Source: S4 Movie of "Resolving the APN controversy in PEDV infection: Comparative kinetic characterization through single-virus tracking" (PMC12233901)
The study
The authors follow single virus particles in live pig intestinal epithelial cells (IPECs) to examine what porcine aminopeptidase N (pAPN), a cell-surface protein, does in the entry of pig coronaviruses. From earlier work, TGEV and PDCoV use pAPN as a receptor, SADS-CoV does not, and its role for PEDV is disputed.

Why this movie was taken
It compares single particles of the four viruses in IPECs overexpressing fluorescently tagged pAPN. Panels: A, PEDV; B, TGEV; C, PDCoV; D, SADS-CoV. Red is virus, its envelope labelled with the lipophilic dye DiD; green is pAPN. White arrows in the opening frame point to one particle per panel. Virus was adsorbed at 4 °C for 30 min, unbound virus washed off, and cells imaged by confocal microscopy at 37 °C; images were filtered to reduce background. Each panel has its own clock in seconds, and the clocks end at different times (123 to 218 s). Frame interval is not stated; no scale bar is visible.

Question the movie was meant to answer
How does each marked particle move over time, how does its position relate to the pAPN signal, and does this differ between viruses?

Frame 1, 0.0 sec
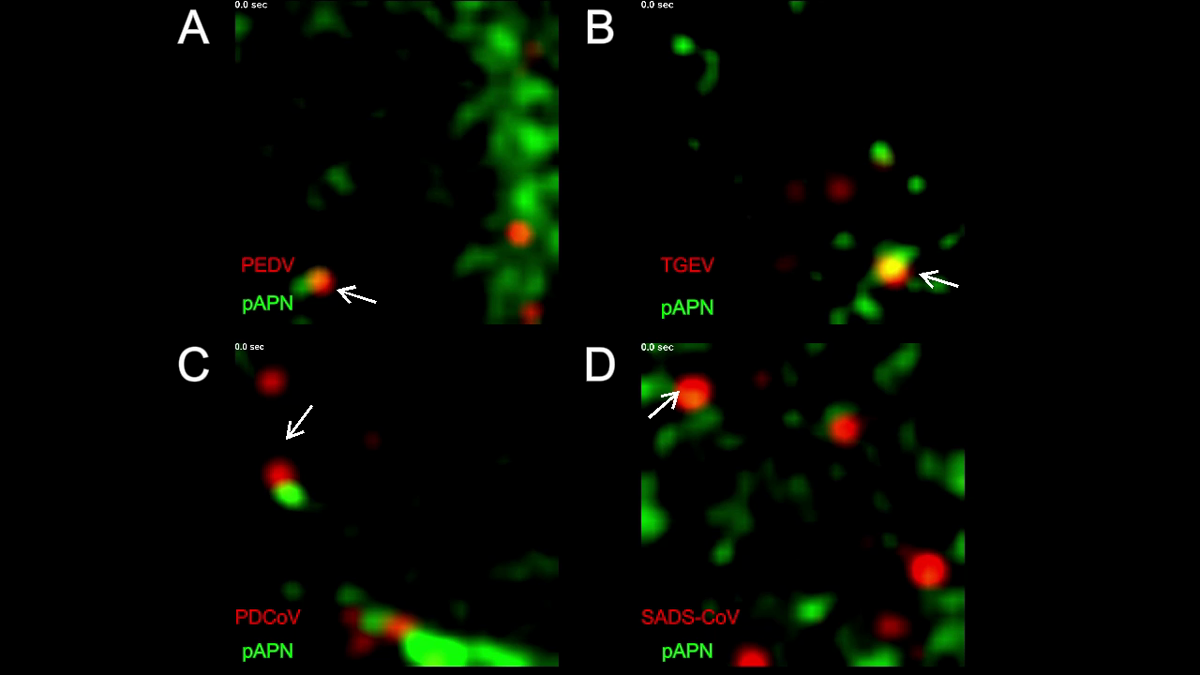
Aminopeptidase N is a zinc-dependent peptidase anchored in the enterocyte plasma membrane, where it trims peptides during digestion; some coronaviruses bind it through their spike protein. These pig epithelial cells overexpress tagged pAPN, and DiD marks the viral envelope, so the movie can ask whether a particle merely touches pAPN, stays bound, or travels with it. Adsorption at 4 °C permits attachment but largely blocks endocytosis. Warming to 37 °C restores membrane traffic, so most particles at time zero are probably still at or near the surface, though the frame cannot place them inside or outside the cell.

The four marked particles start from different relationships with pAPN. TGEV already coincides with a strong pAPN cluster, as expected for a virus that uses it as a receptor. PEDV overlaps one side of a small pAPN spot, while PDCoV abuts a bright one with only a narrow overlap. SADS-CoV sits against pAPN patches with slight overlap at its edge, despite not needing the receptor, so with this much pAPN on the cell, some contact is probably chance. Overlap at light-microscope resolution means proximity, not binding; sustained joint movement would be stronger evidence.

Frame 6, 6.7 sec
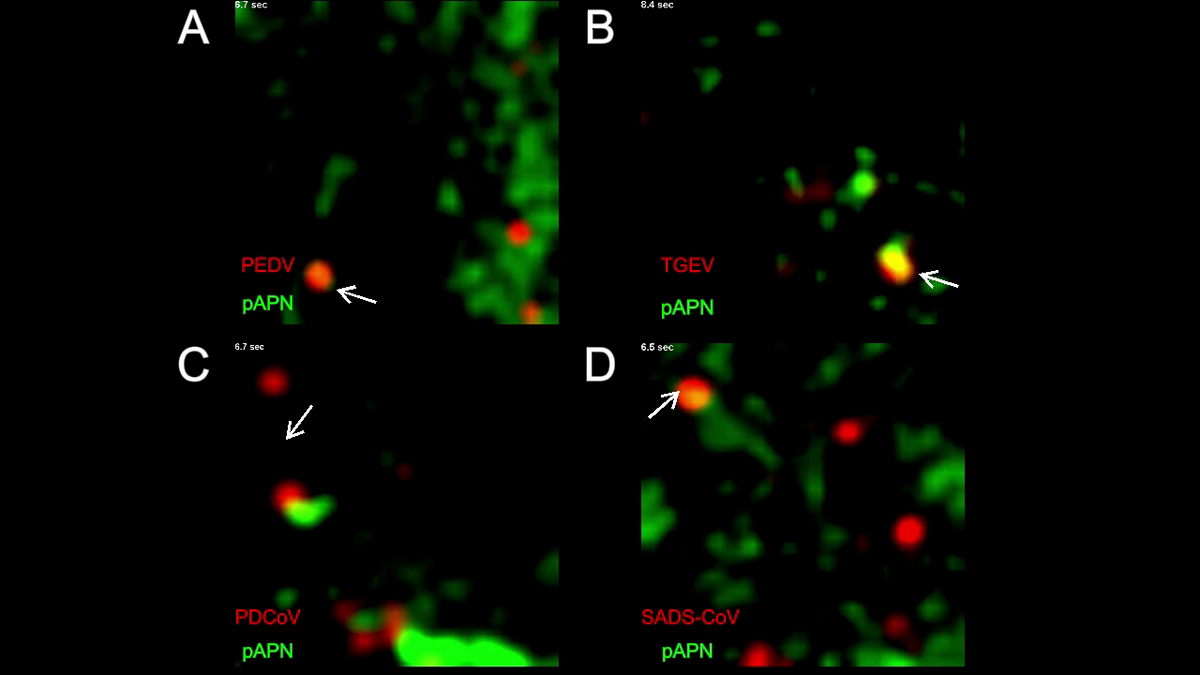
PDCoV gives the first sign of joint transport: over 6.7 s the marked particle and its bright pAPN spot shift together in small steps toward the pAPN-rich region, the spot staying on the same side although it stretches. A neighbouring PDCoV particle stays put, so stage drift is not the cause. Virus and pAPN probably share a membrane patch or a vesicle, but the offset leaves direct binding unproven.

TGEV barely moves and keeps a strong pAPN signal while smaller pAPN spots around it rearrange, consistent with a stable receptor-bound complex. PEDV also stays in place; its flanking pAPN spot now lies within the particle's outline, though the overlap has weakened slightly since 3.3 s.

The marked SADS-CoV particle is nearly stationary as pAPN reshapes around it, so its fluctuating overlap could be passing contact. Nearby, one SADS-CoV particle loses its adjacent pAPN patch and another moves without visible pAPN accompanying it, as expected for pAPN-independent behaviour.

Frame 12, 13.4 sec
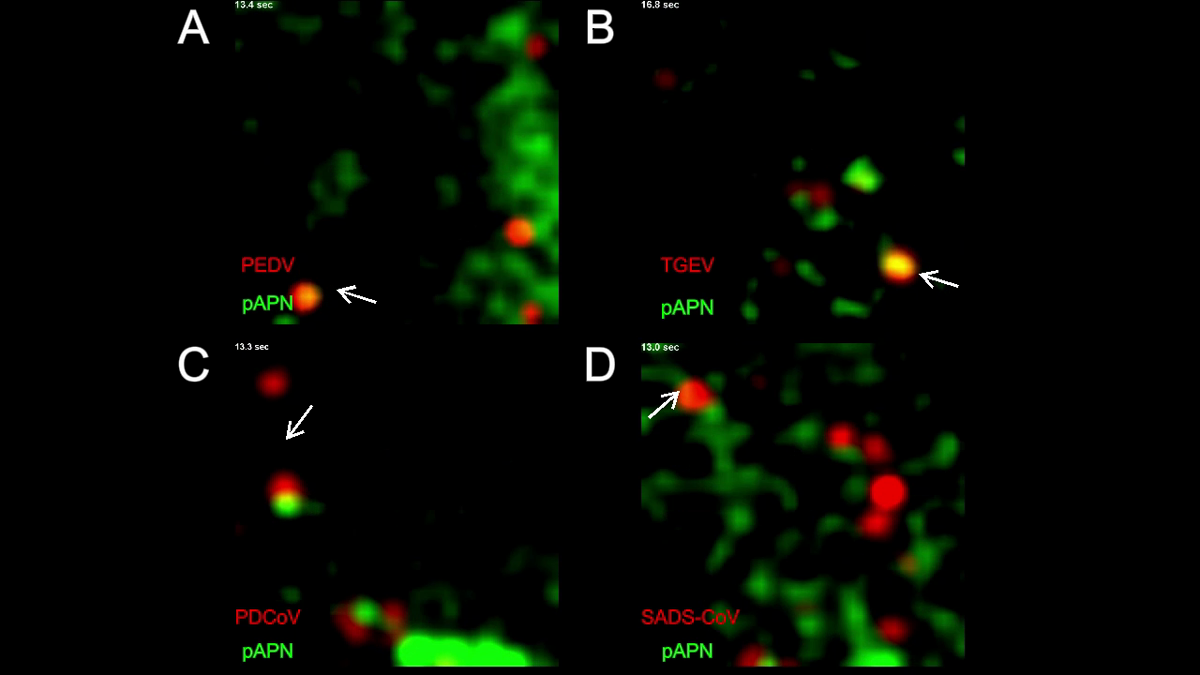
PEDV now moves with pAPN. The marked particle shifts only slightly at first, then makes a clear step by 13.4 s, and pAPN signal stays within its outline while a neighbouring PEDV particle holds still. Attachment to a shared mobile membrane patch or early endocytic carrier would explain this; one step cannot show whether PEDV binds pAPN directly or whether it has been internalised.

PDCoV keeps its pAPN spot, but the spot swings around the particle, shrinks and overlaps it more, as the virus edges back. My earlier reading of a fixed-side spot and progress toward the pAPN-rich region no longer holds; a flexible tether or small rotating carrier is plausible. TGEV remains nearly stationary, its strong overlap persisting as the surrounding pAPN reshapes.

SADS-CoV again shows transient contact: the marked particle's overlap nearly vanishes, then weakly returns without movement, and a neighbour gains and loses strong pAPN contact within seconds. Other particles cluster nearby with little pAPN, though their tracks are ambiguous.

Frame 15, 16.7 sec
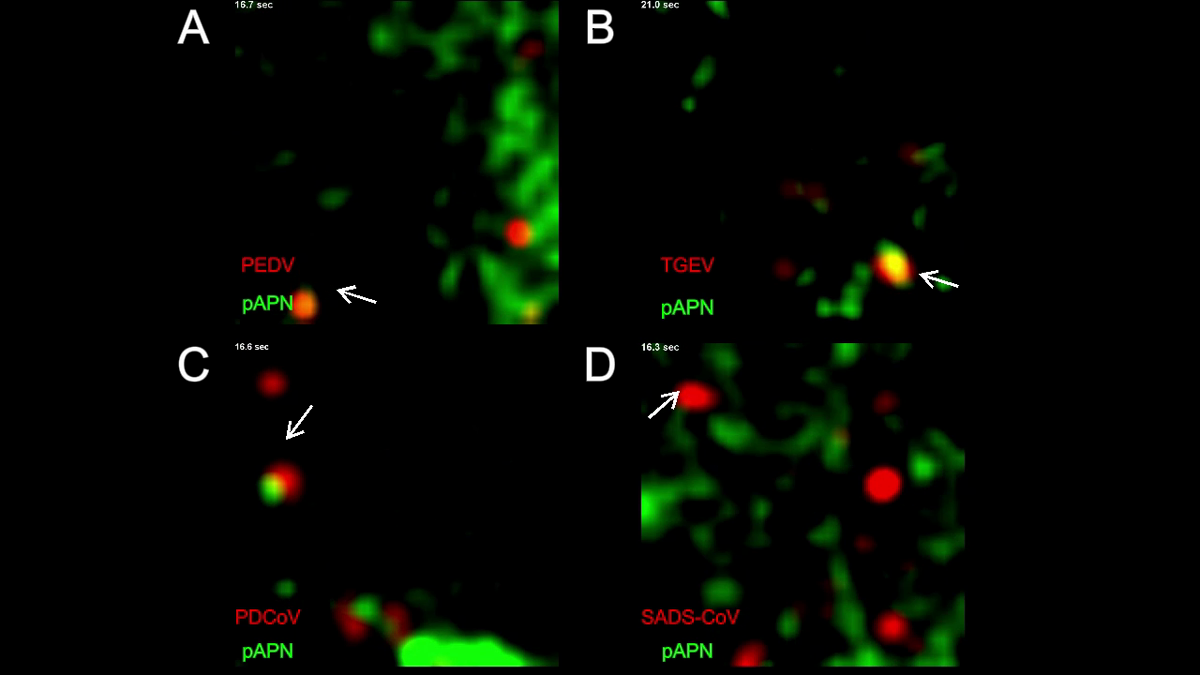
SADS-CoV and the other viruses diverge here. The marked SADS-CoV particle stays in place while the pAPN network around it reorganises, and its faint overlap is now gone, which supports passing contact rather than a shared complex. Several particles crowded around its large, bright neighbour have also left or dimmed. They may have moved or drifted out of the focal plane, and one step cannot separate these.

PEDV takes another short step in the same direction, with pAPN now spread more evenly through its outline, so joint movement has lasted two steps. Association is not uniform, however: a stationary PEDV particle beside the pAPN-rich region loses most of its overlap, while the one below it gains some.

PDCoV's pAPN spot swings about a quarter turn around the particle yet stays attached, strengthening the tether or rotating-carrier idea. TGEV hardly moves. Its overlapping pAPN elongates beyond the particle while a separate bright patch nearby disappears, so its pAPN association outlasts turnover around it.

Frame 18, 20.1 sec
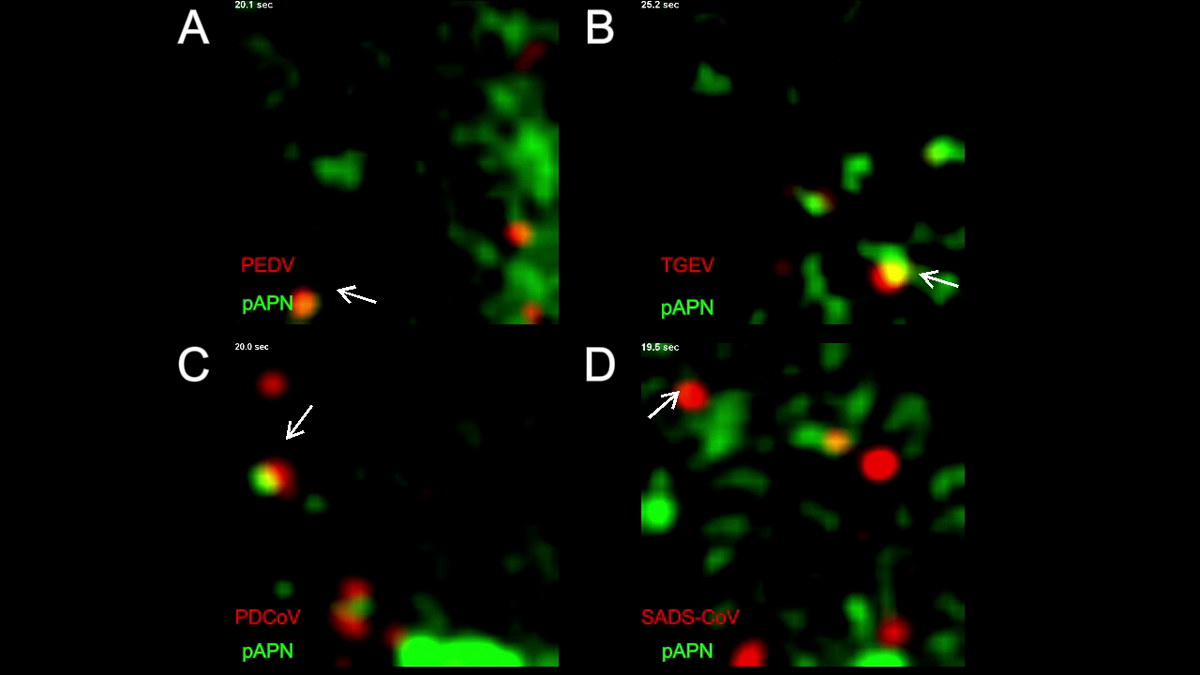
PAPN overlap alone does not separate the viruses, because even SADS-CoV now has a particle strongly coincident with pAPN. In that panel the pAPN network breaks into separate patches, and a faint particle at a patch edge brightens and coincides strongly with it. With pAPN overexpressed, chance overlap or shared membrane is plausible. The large SADS-CoV neighbour steps toward that site without carrying pAPN, and the marked particle stays put, still largely pAPN-free beside a large patch.

The marked PDCoV particle and its pAPN spot shift slightly together, with more overlap, extending their persistent association. TGEV also keeps strong pAPN overlap, though the cluster now lies to one side and extends beyond the virus. Two other TGEV sites gain pAPN, perhaps through receptor recruitment.

PEDV pauses with pAPN still inside its outline. Its two neighbours reverse their overlap changes, so those earlier gains and losses were probably fluctuations rather than binding or release.

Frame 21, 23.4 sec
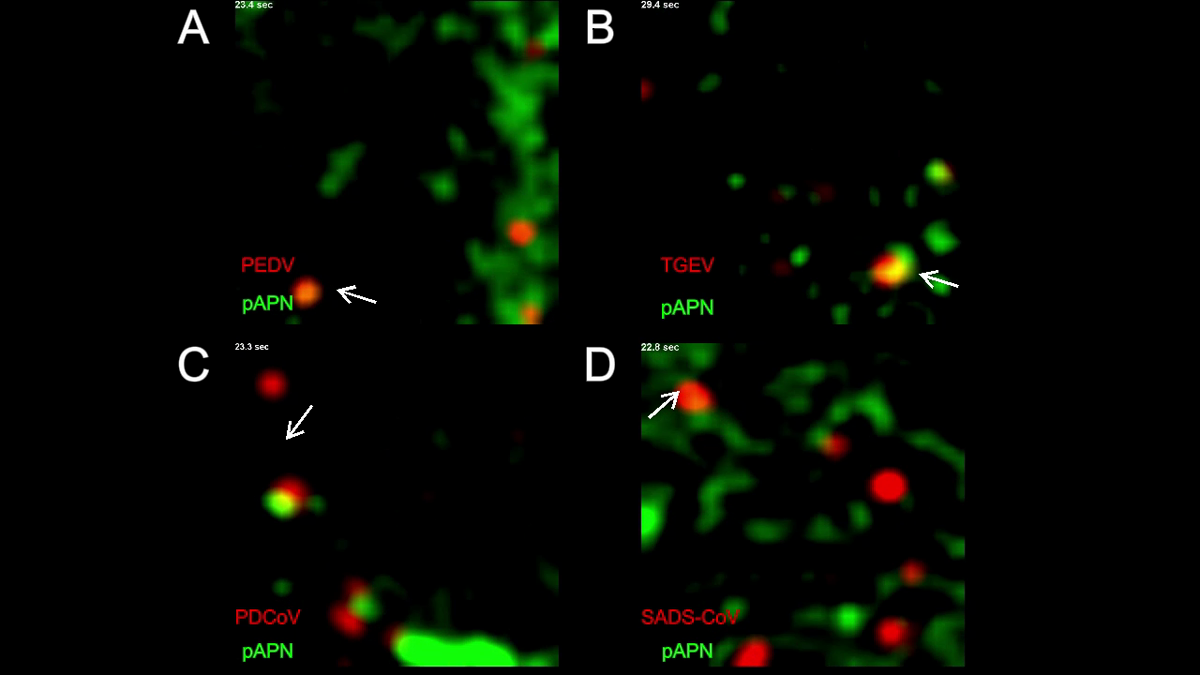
PDCoV now makes its clearest joint move: the marked particle and its pAPN spot step together toward the pAPN-rich region while the neighbouring particle and a small pAPN spot nearby stay put. The pair turns slightly as it goes but does not separate. A shared carrier or mobile membrane patch, perhaps pulled by a motor, fits this better than chance overlap, though one step could also be diffusion. PEDV reverses instead, stepping about half its own diameter back toward where it came from with pAPN still throughout its outline, so its earlier steps look more like a short excursion than directed transport.

TGEV's marked particle keeps its strong overlap even as the surrounding pAPN breaks into small spots. A second TGEV particle moves with its pAPN, but the other site that had gained pAPN loses it, weakening my receptor-recruitment suggestion there.

SADS-CoV's coincident particle dims and keeps only edge contact, so that strong overlap was transient. The marked particle regains weak overlap without moving appreciably as pAPN reorganises around it, while its large neighbour moves again without pAPN.

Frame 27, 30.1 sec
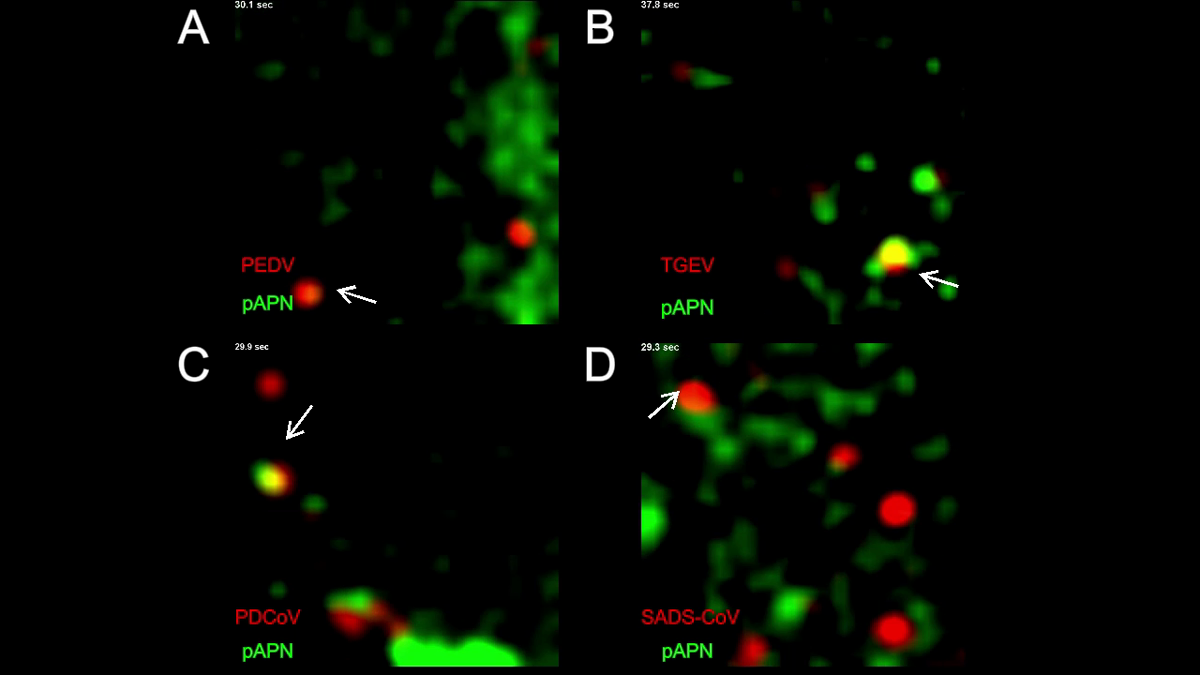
PDCoV and its pAPN now reverse course together, moving away from the pAPN-rich region and back toward the stationary neighbouring particle. The pAPN spot swings around the virus and overlaps it more, while the small pAPN spot beside the pair is left behind. This strengthens the case for a shared membrane patch or carrier, but the reversal weakens my suggestion of motor pulling: confined diffusion or back-and-forth transport now fits at least as well.

TGEV's marked particle drifts in two small steps in the same direction, with pAPN spreading across most of it, so strong association persists during movement as well as at rest. The other pAPN-associated TGEV particle ends with its pAPN displaced to one side, so even a receptor user varies.

PEDV pauses while its pAPN falls to less than half, leaving signal over only about a quarter of the virus. Association with pAPN is therefore much less steady here than it looked while the particle moved, although a trace remains.

SADS-CoV's large neighbour keeps moving without pAPN. The formerly coincident particle shifts off its old patch and meets another small one, while the marked particle's overlap nearly vanishes and weakly returns: again, passing contacts.

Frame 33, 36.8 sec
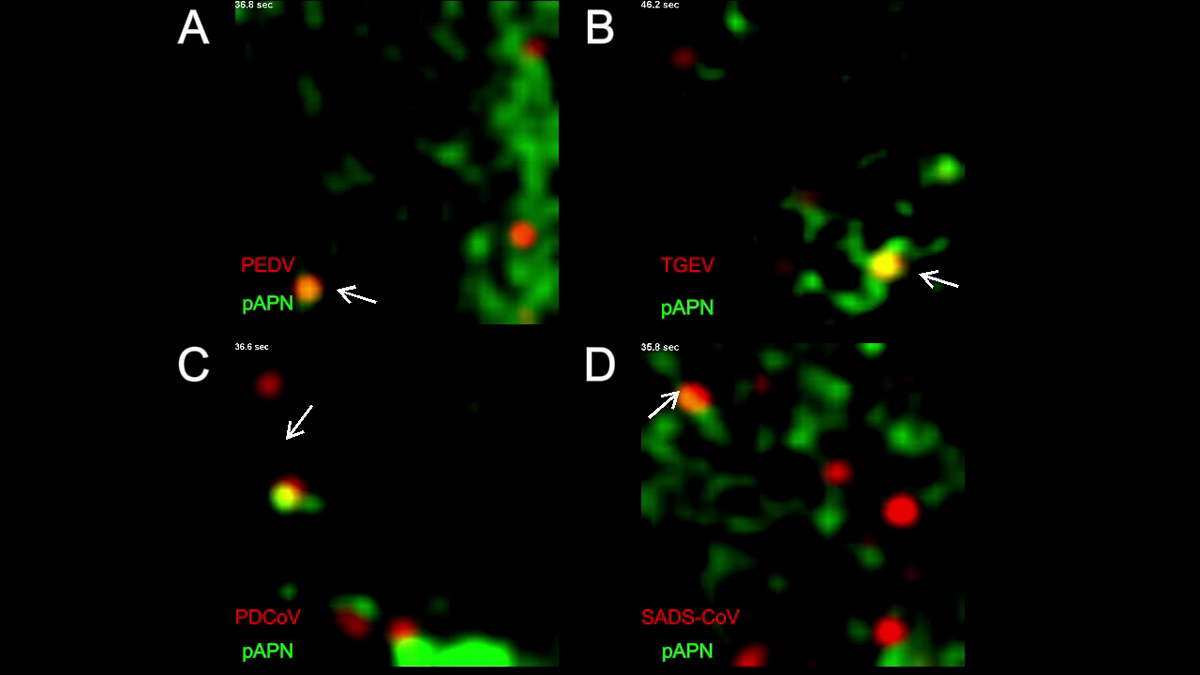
PDCoV again reverses together with its pAPN. The pair makes one large step toward the pAPN-rich region, meets the small pAPN spot it had left behind, then eases partway back. Its own pAPN swings about a third of a turn toward the leading side and comes to cover most of the virus without separating, while the neighbouring particle stays put. Repeated joint back-and-forth fits a shared carrier or patch in a confined area better than directed transport.

PEDV regains pAPN throughout its outline while barely moving, reversing the earlier near-loss. Its neighbour beside the pAPN-rich region loses and regains overlap without moving, so fluctuation alone could explain part of that gain.

TGEV's marked particle pauses and then eases slightly back the way it had drifted, keeping its pAPN, while surrounding pAPN spots become branching strands that reach it. These could be membrane or endosomal tubules, or recruited pAPN; the image cannot distinguish them.

SADS-CoV's marked particle stays still but again gains broad overlap across one side, approaching what it had at 6.7 s, so my "passing contact" reading needs this overlap to fade. Another SADS-CoV particle loses its pAPN, then moves, without pAPN accompanying it.

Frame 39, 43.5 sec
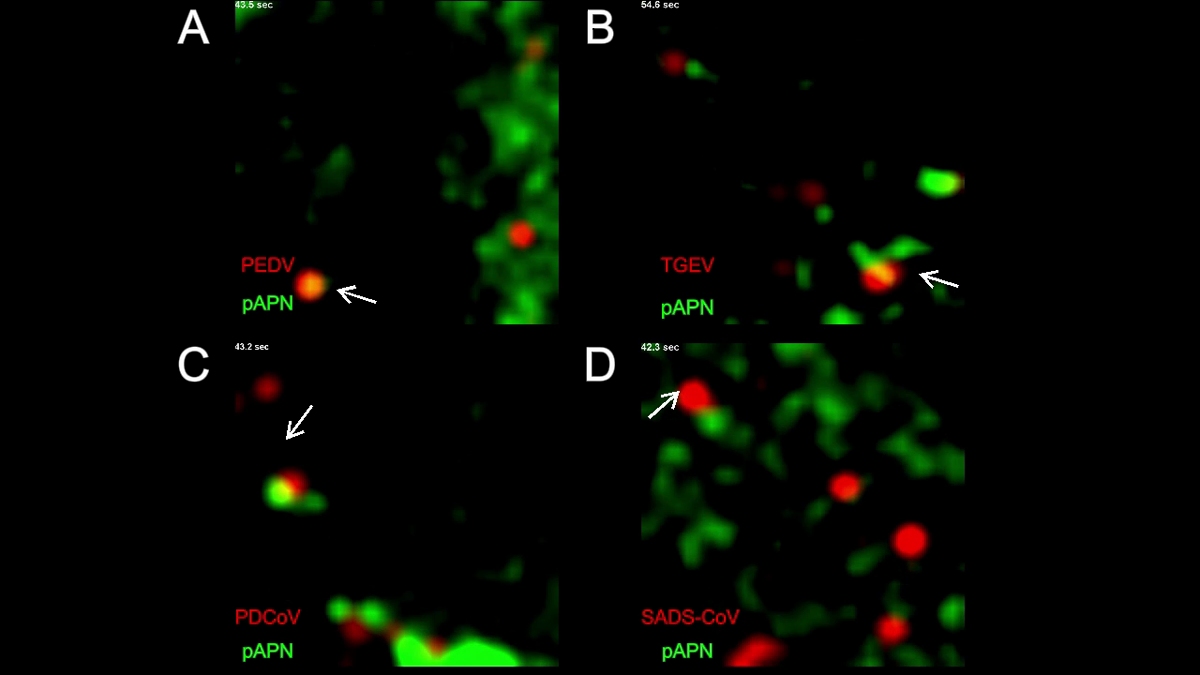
SADS-CoV passes the test I set last time: the marked particle's broad pAPN overlap weakens, then shrinks to contact with a patch at its edge while the virus stays put, so passing contact remains the better reading. Its large neighbour again moves without pAPN. A particle farther away dims almost completely and then returns, so some earlier disappearances were probably focal excursions.

TGEV's marked particle makes one clear step, continuing its reversal and passing beyond where its earlier drift began, then almost stops; its movement so far is local wandering rather than steady transport. The pAPN strands around it collapse to a small cluster and then branch again, but now from one side, leaving part of the virus pAPN-free. This is its weakest overlap for some time, yet contact survives the rearrangement, consistent with local receptor binding within mobile pAPN-bearing membrane.

PEDV hardly moves, with pAPN still inside its outline; the signal rises, then falls, so the earlier gain was largely fluctuation.

PDCoV and its pAPN ease away from the pAPN-rich region with a wider offset, still touching. The smaller pAPN spot now remains beside them, perhaps as part of the same membrane structure.

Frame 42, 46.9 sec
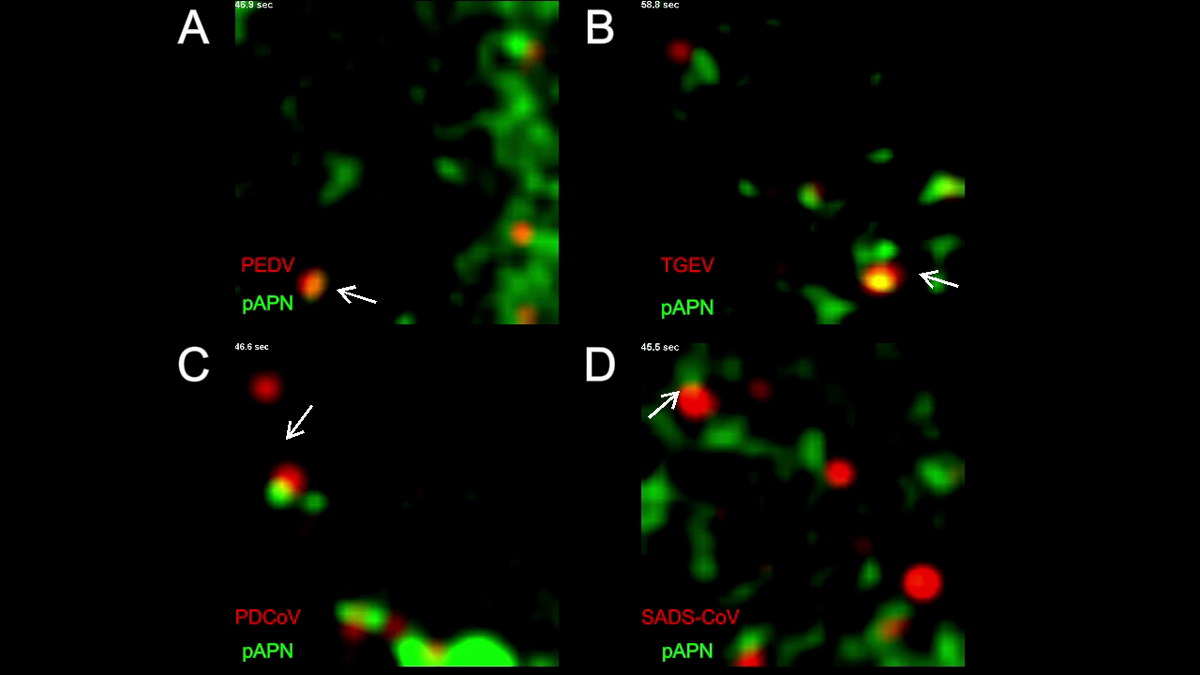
SADS-CoV's marked particle now exchanges one pAPN contact for another: the patch at its edge is gone, and a different patch touches its opposite side, while the virus shifts only slightly. Because the whole pAPN network reorganises at once, chance encounters explain this better than one patch swinging around the particle. The large neighbour makes a long step without pAPN, whereas a nearly stationary SADS-CoV particle gains overlap.

TGEV's marked particle regains strong pAPN overlap as the branching strands shrink to separate spots, so last frame's weakening was not release. A second TGEV particle goes from lying beside pAPN to overlapping it, compatible with receptor capture or chance.

PDCoV edges away from the pAPN-rich region and keeps its main pAPN spot, but the smaller spot separates from it. They may have been a dividing membrane structure or merely neighbours.

PEDV hardly moves; pAPN persists but sits toward one side. Its neighbour gains overlap in place, so this remains fluctuation.

